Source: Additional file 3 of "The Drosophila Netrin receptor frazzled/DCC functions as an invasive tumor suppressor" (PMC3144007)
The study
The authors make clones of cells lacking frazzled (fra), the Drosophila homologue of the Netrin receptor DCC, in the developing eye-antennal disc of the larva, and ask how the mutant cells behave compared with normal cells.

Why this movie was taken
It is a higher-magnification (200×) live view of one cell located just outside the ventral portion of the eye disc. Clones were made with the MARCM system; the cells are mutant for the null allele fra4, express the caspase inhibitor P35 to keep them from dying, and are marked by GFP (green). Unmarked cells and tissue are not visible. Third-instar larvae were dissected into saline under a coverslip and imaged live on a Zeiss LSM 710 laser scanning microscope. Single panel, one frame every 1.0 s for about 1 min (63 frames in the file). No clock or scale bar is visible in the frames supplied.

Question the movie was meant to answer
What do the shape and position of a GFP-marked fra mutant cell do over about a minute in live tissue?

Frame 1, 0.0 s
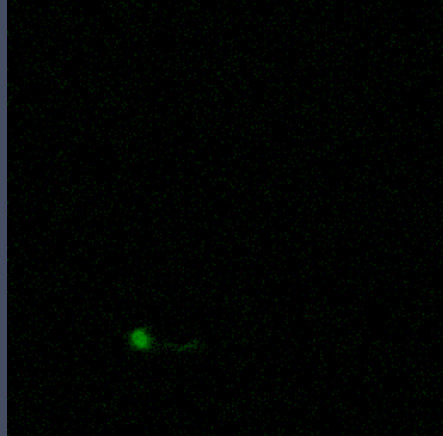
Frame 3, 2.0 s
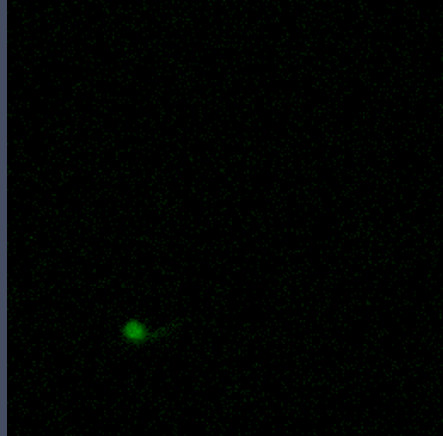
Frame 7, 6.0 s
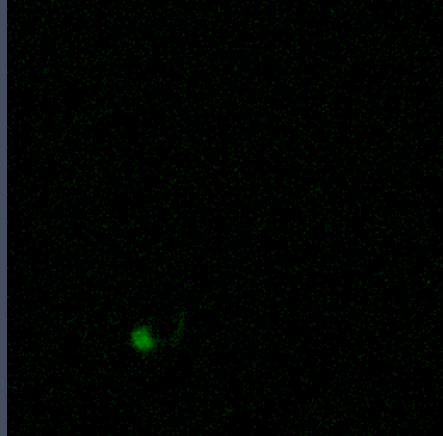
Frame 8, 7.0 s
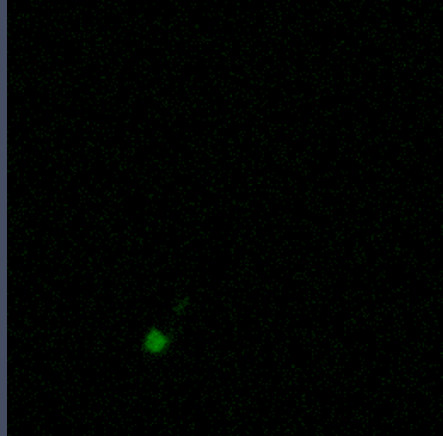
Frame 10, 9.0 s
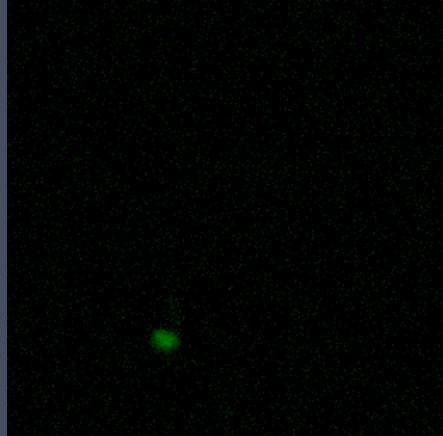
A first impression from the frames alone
The object may not be a disc cell: a flagellate, hemocyte or fragment could look the same. Seen: a compact body with one whip-like process of fixed length, moving in three dimensions with no visible attachment. Body and process stay coherent for a minute. The body looks filled and brightest in the middle, with no rim or dark nucleus resolved. Established: trypanosomatid flagellates occur in flies and typically swim with a single flagellum in front, and hemocytes float free in the hemolymph. Inference: position outside the disc plus signal in the GFP channel does not prove fra-clone identity. If the object is something else, it says nothing about Frazzled. GFP signal argues against a parasite unless it is autofluorescence or stain uptake.

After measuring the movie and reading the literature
"Migrating" fly tumour cell resembles a drifting fragment
In one live preparation, the glowing "migrating cell" outside the fly eye disc is about a third as wide as clearly outlined mutant cells nearby and jiggles like a free particle in liquid, so it is more likely a shed piece of a cell than a crawling cell or a swimming parasite, though no stain was used to prove what it is.

No stain, scale bar, bead control or P35-only movie exists for these objects, so what they are cannot be proved. What can be measured narrows the choice.

The first reader's description holds. One compact, filled body carries one flexible thread; both stay together for a minute while the object passes in and out of focus.

Size. The 55x movie shows the supposed parent clone and two floating objects in the same frames. By one method, the objects have median widths of 5.0 px (16 frames) and 4.8 px (12 frames); six clone-cell profiles are 9-18 px, the four largest 13-18. So 2 of 2 objects are narrower than 6 of 6 profiles. The smallest profiles leave room for a shrunken cell. Under an inferred pixel size the body is about 1.6 um and its thread about 5 um.

Motion. One object was tracked closely, in 40 of 63 frames. At 1-5 s its spread is equal in both axes, nearly linear and without memory; the 55x movie gives a similar spread for the bright dot. Simulation disfavours self-propulsion of 4 px/s or more, about 0.4 um/s, but not a weak 2 px/s. The measured diffusion, 14.9 px2/s, is near a rough thermal estimate of 16, which varies from 11 to 20 with small changes in assumed scale. Not everything fits: y spread bends upward beyond 6 s, one axis is non-normal, separate stretches differ, and the faint object moves less than the bright one. Flow, walls and few steps could cause this, but that is inference.

Apparent extension and retraction of the process needs only bending and defocus: contour length is 50-68 px in 13 frames.

A detached piece of a GFP-marked cell, drifting in saline, is my choice at about 65%. A shrunken whole cell is next. A swimming flagellate and an ordinary hemocyte fit poorly, the first for lack of propulsion and both for size; a stalled flagellate remains possible.

The paper calls these objects migrating cells and reports, without data, an autofluorescence check. It does not, in passages read, measure size or compare passive motion. Shed fragments on threads are known from dying monocytes and migrasomes; new here is only the re-reading. The fixed-tissue invasion evidence is untouched. How the fragment arose, and whether Frazzled matters, are untested. One preparation.

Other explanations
1. Small, shrunken or dying whole fra cell, moving passively or crawling (the authors read it as a migrating cell): about 17%. For: GFP, position, authors' statement that motility was never seen with P35 alone, smallest clone profile 9 px. Against: size of 2 of 2 objects; no persistence in the tracked one.
2. Flagellate: about 6%. For: shape. Against: no net propulsion detected along the tail (1.8 +/- 1.1 px/s, n=26, p=0.19); 4 px/s (about 0.4 um/s) or more disfavoured by simulation (4%; 6 px/s 0.4%), while flagellates swim at many um/s (established knowledge). Smallest free-flagellum insect forms are about 4 um long. A stalled or sick one is not excluded; a fast beat cannot be seen at 1 frame/s.
3. Hemocyte: about 4%. Against: size (plasmatocytes about 8-10 um, established knowledge); the authors say autofluorescence was checked, but that would not exclude an engulfer of GFP debris.
4. Autofluorescent microbe or debris: about 5%. Against: authors' unshown check. Green-only colour in both is weak because it may be pseudocolour.
5. Imaging artefact: about 3%. Stage shift, clipping and repeated frames excluded; shared vibration not supported (step correlation x -0.45, y 0.06, n=14).

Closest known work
Nearest opened: PMC4490561. Dying monocytes make beads-on-a-string protrusions that shear into 1-4 um apoptotic bodies. Same: size and bead-plus-thread form. Differs: human cells in culture, apoptotic, whereas these clones express P35. 
PMC3144007 (opened): the same movie, read as migration. 
PMC11473597 (opened): migrasomes, about 2 um vesicles on retraction fibres, later detached; same size and form, no marker tested here. 
PMC11042361 (opened): tumour cells shed 1-11 um fragments under shear; different cause. 
PMC3834336 (opened): trypanosomatid sizes; smallest free-flagellum insect forms about 4 um. 
PMC3639215 (opened, passages only): trypanosomatids in wild Drosophila; no size found in those passages. 
PMC5843272 (abstract only): Frazzled overexpression causes motile-type protrusions; opposite manipulation.
LEFT AS NEW: only the re-reading of these objects as subcellular and passively moving. Shed tailed fragments themselves are known.

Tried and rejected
First tracking let the fit jump onto the tail when the body was defocused (frames 33, 35, 36, 40-44) and gave x MSD 146 px2 at 1 s; those frames were dropped by inspection, along with other dim ones, which biases the sample towards in-focus moments. With peak >60 or >100 cuts, D at 1 s stays 14-17 px2/s. Tail-first swimming: 2.8 +/- 1.4 px/s in 15 frames without drift removal became 1.8 +/- 1.1, p=0.19, n=26. A weak swim of about 2 px/s cannot be excluded. Rotational diffusion from tail angle: too sparse (n=10 at lag 1). My earlier clone-cell width of 12-19 px was read by eye from four cells; one shared method on six profiles widened it to 9-18 px, so the probability was lowered. Ten searches found no paper re-examining the object.

